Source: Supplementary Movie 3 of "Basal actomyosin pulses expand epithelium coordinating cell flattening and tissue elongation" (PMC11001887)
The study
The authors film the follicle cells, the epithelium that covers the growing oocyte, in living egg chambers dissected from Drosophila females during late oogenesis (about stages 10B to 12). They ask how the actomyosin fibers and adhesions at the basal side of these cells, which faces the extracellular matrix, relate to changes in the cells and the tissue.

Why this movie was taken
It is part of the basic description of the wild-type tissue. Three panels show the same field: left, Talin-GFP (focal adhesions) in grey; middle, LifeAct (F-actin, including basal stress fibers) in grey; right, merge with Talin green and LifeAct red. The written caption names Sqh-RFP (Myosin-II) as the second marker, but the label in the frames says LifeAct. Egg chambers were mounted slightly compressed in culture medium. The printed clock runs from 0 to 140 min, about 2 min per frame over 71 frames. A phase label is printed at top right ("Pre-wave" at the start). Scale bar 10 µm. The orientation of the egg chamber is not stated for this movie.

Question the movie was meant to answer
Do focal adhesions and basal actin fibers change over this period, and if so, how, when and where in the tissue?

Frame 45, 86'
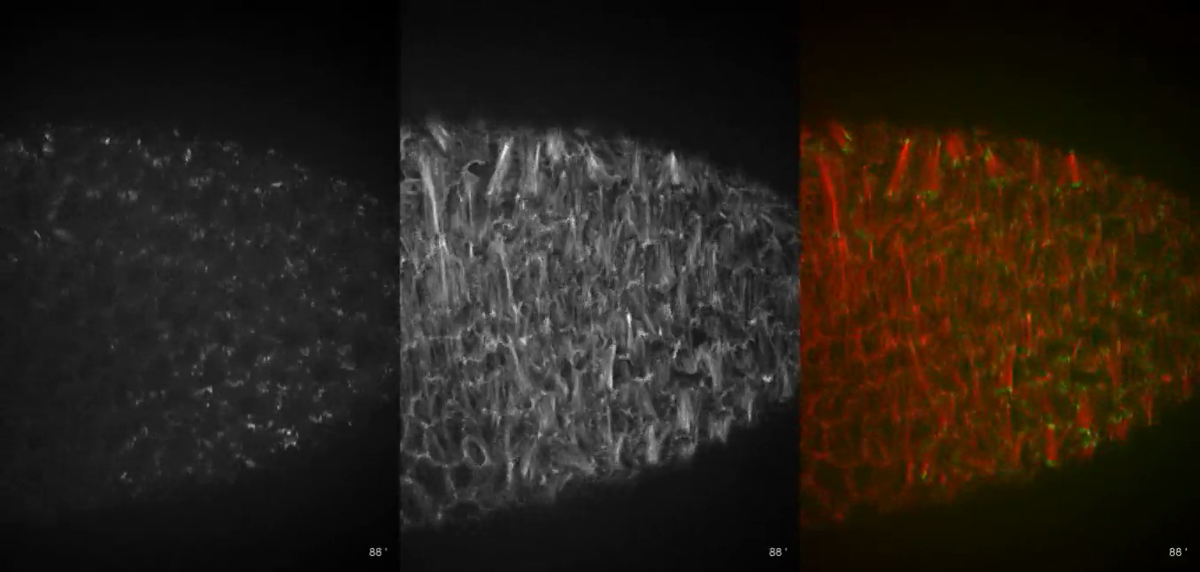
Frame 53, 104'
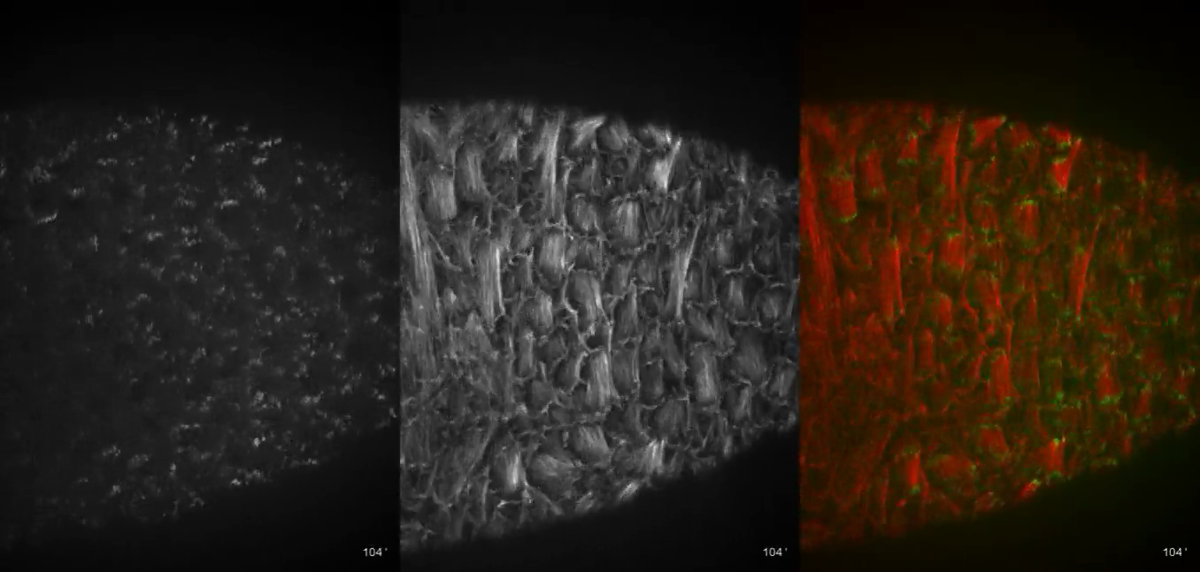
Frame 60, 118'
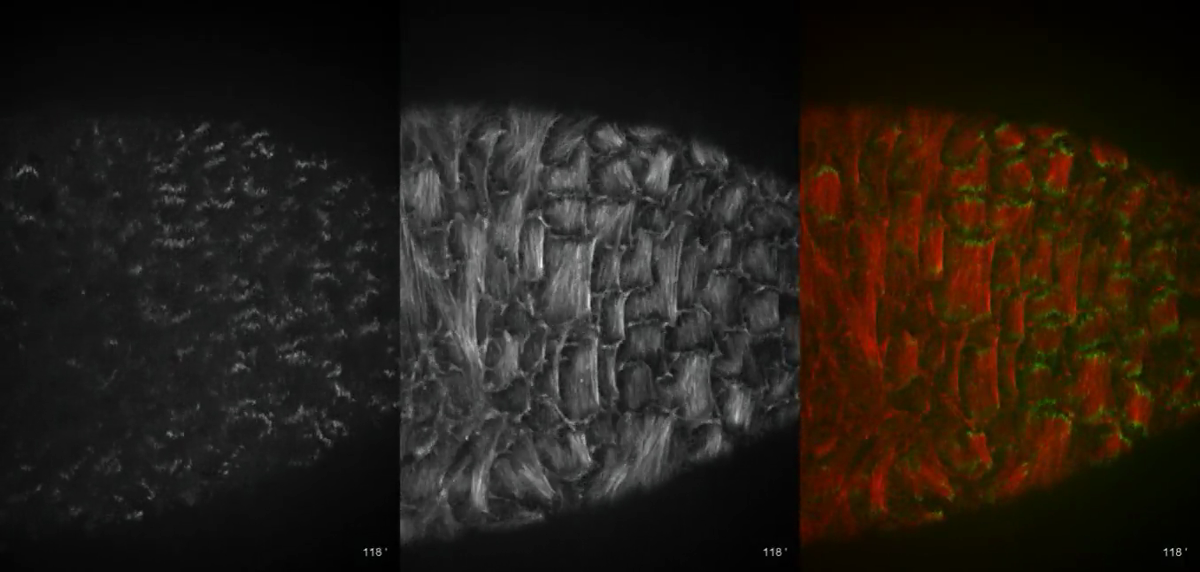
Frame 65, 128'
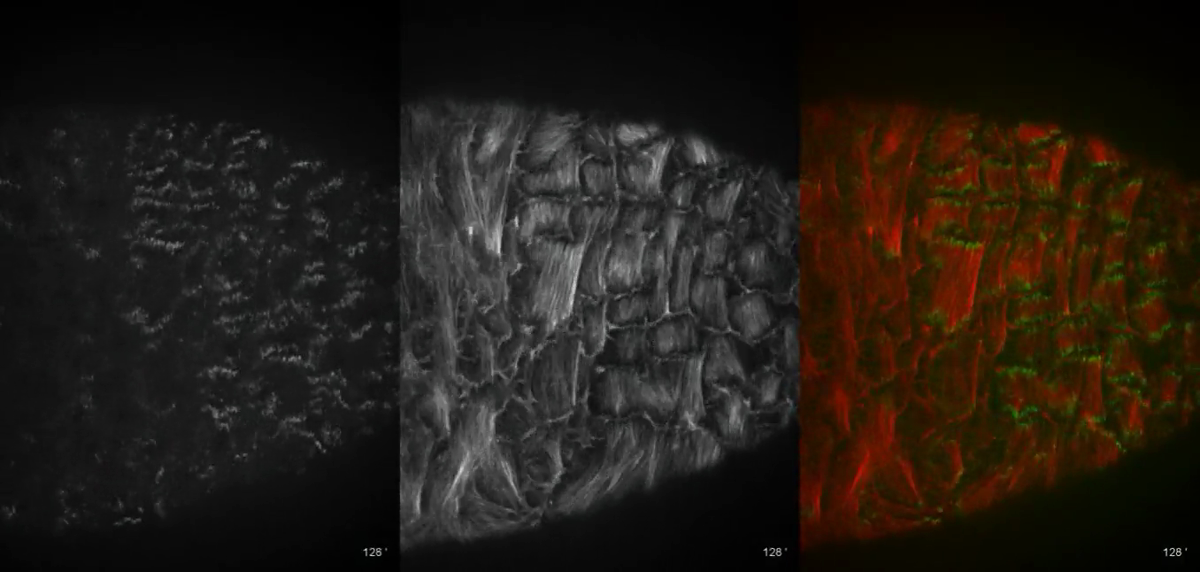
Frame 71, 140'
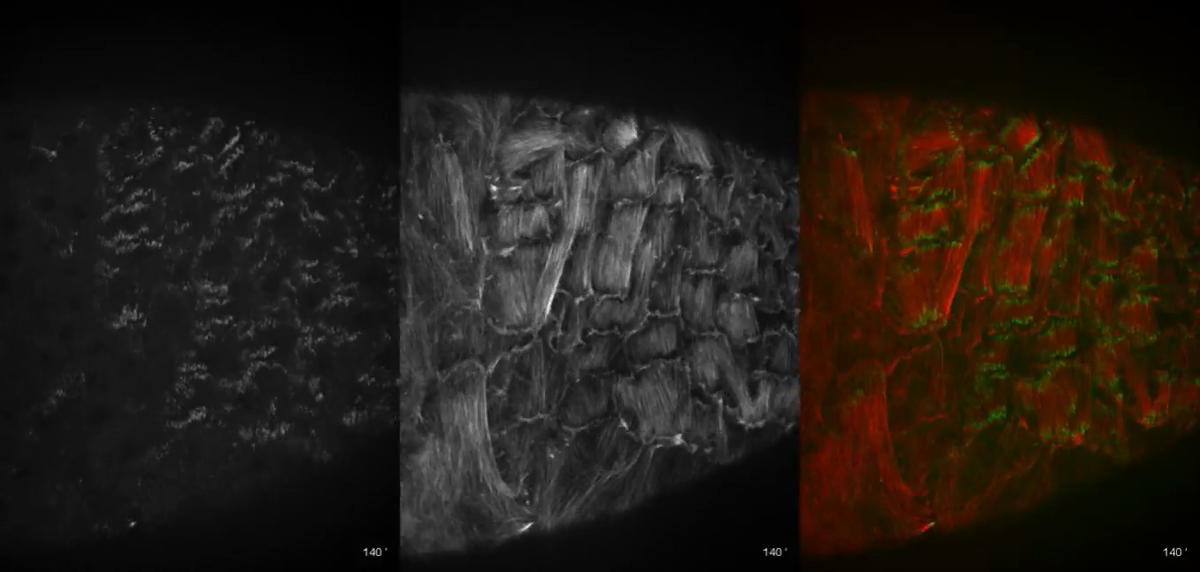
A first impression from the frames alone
Pole-side cells spread while cells farther away are carried off and slightly compressed, as anchorage returns. Seen: from about 100' cells far from the pole slide away from it much more than cells beside it. Faces from mid-tissue to the pole broaden, while those farther away become slightly compressed. This begins as fibers and Talin clusters return, and before then the sheet crept slowly the other way. Inference: the newly anchored cells may spread actively and push the weakly anchored zone. Alternatively, oocyte growth may stretch the sheet and reinforce adhesions through tension. The compression farther away is easier to explain by pushing than by uniform inflation.

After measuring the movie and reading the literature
Egg-covering cells spread as the sheet slides
As the fly egg cell grows, covering cells near its tip regain their grip and spread and the sheet slides away from the tip, as the source paper already reports; a squeeze of the cells ahead is seen in the image flow but was not confirmed in individual cells.

The test that the boldest part of this finding needs, shorter cells ahead of the spreading zone, did not confirm it. Linking outlines between frames in two wild-type E-cadherin movies gave no consistent shortening at the expected place and time (39 of 68 and 27 of 51 cells shorter in Movie 4; 7 of 28 in Movie 1). Errors were as large as the effect, and the same test caught pole-side stretch only sometimes, so it is weak evidence against rather than a disproof.

The rest of the observation stands. The follicle-cell sheet creeps toward the pole for about 85 minutes, then reverses: tissue far from the pole slides at about 0.5 um/min and tissue beside the pole at about 0.1. Block matching, kymographs and imposed-motion controls agree. Stretch along the axis was present in 15 of 16 and 16 of 16 frames in the two zones between mid-tissue and the pole, weaker right at the pole. Talin clusters return in these zones and at the pole but not in the far third. Sliding with pole-side stretch repeats in 2 of 2 other wild-type movies; in the one Talin RNAi movie the sheet moves slowly, with no pole-side stretch.

Far-side shortening exists as image motion: 13 of 16 frames and 6 of 6 height bands in the outer strip, but 10 of 16 and 3 of 6 in its neighbour. A virtual image edge did not produce it. Movie 4 flow has a similar band moving anteriorly, clearer in E-cadherin than LifeAct. Blur, overlapping fibers, curvature and projection could still explain it.

Most of this is in the source paper: anterior velocity with a slightly negative pre-wave value (Fig. 1j), Talin loss and return within the wave area (Supp Fig. 4l,m), slowed spreading after Talin, Rac1 or Rho1 loss (Fig. 3), and near loss of spreading without nurse-cell dumping (Fig. 5). It concludes that active protrusion and passive deformation by the growing oocyte act together.

No cause was tested here. The need for dumping, and Talin rising after area or F-actin (Fig. 2l,o), make a push by re-anchored cells an unlikely main driver. A strain sign change would argue against uniform inflation, but its negative half is unconfirmed. I found no mention of crowding ahead of the wave in what I opened or searched. Three-dimensional tracks of single cells would settle it. I rate this as a known process, correctly seen, with one small unproven addition.

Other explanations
(a) Newly anchored cells actively push. For: stretching zones are Talin-rich and the far zone Talin-poor in 1 movie; Talin RNAi moves at most 2.9 px/5 min against 9.3 in wild type (also Fig. 3n). Against: dumping is required; in the paper Talin rises after area and F-actin in ruffling and after F-actin in spreading (Fig. 2l,o), so adhesion follows; Talin loss also impairs oocyte elongation (Fig. 4k). About 20% as main driver. Laser cut or local knockdown needed and not available.
(b) Uniform inflation. For: oocyte growth. Against: strain differs by zone and changes sign in the main movie. About 5% in pure form; uneven inflation is part of the best explanation, and without real shortening it suffices.
(c) Cells ahead, or no-wave dorsal cells, contract or resist. For: no-wave cells keep their fibers (Supp Fig. 2l-o); late anterior patch bright in LifeAct in Movie 4. Against: in the main movie the far zone loses Talin. About 20%.
(d) Shortening is optical or projection error. For: single plane of a curved chamber, blur, overlapping fibers, failed cell test. Against: virtual-edge control, Movie 4 band mid-image. About 50-60% for the shortening, under 5% for the sliding.
(e) Rolling or drift. Against: long-axis gradient plus widening. Under 5%; the early creep may include drift.

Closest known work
PMC11001887 (opened; source, and the only paper opened): reports the same spreading, velocity, Talin loss and return in the wave area, and dependence on dumping and Talin. Left as new: only the possible AP shortening ahead of the wave, unconfirmed in cells. Seen as search openings only, not opened: PMC7703951 (nurse-cell pressure gradient and an anterior flattening wave; different cells, stage, direction), PMC10112906 (centripetal migration; different cell group), PMC7263567 (integrins and basal actomyosin; spreading not mentioned in the part seen). Six searches gave no hit on crowding ahead of spreading; search covers titles and abstracts only.

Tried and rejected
First draft's 30% for the moving band: cut after the cell-outline test failed. Lattice shrinkage to 0.5x near the left edge: not used for size. A check block matching at x 24: search truncated by the edge, not used. Checks gave no tracking output and a check failed on a missing library. Movie 1 segmentation by position went partly against shortening: anterior AP length at 110-170 rose from 37 to 55 px by frame 62 then 40 and 49, while lateral length fell from 55 to 36, so those cells narrowed sideways. Linked cells also gave pole-side AP changes within error in several windows (Movie 4 frames 21-25, -0.1 +/- 3.2; Movie 1 frames 55-67, -1.0 +/- 1.8), so that test is insensitive to stretch too; it detected it mainly at Movie 4 frames 13-17 (+3.5 +/- 1.7). Dumping-blocked movies were not offered.

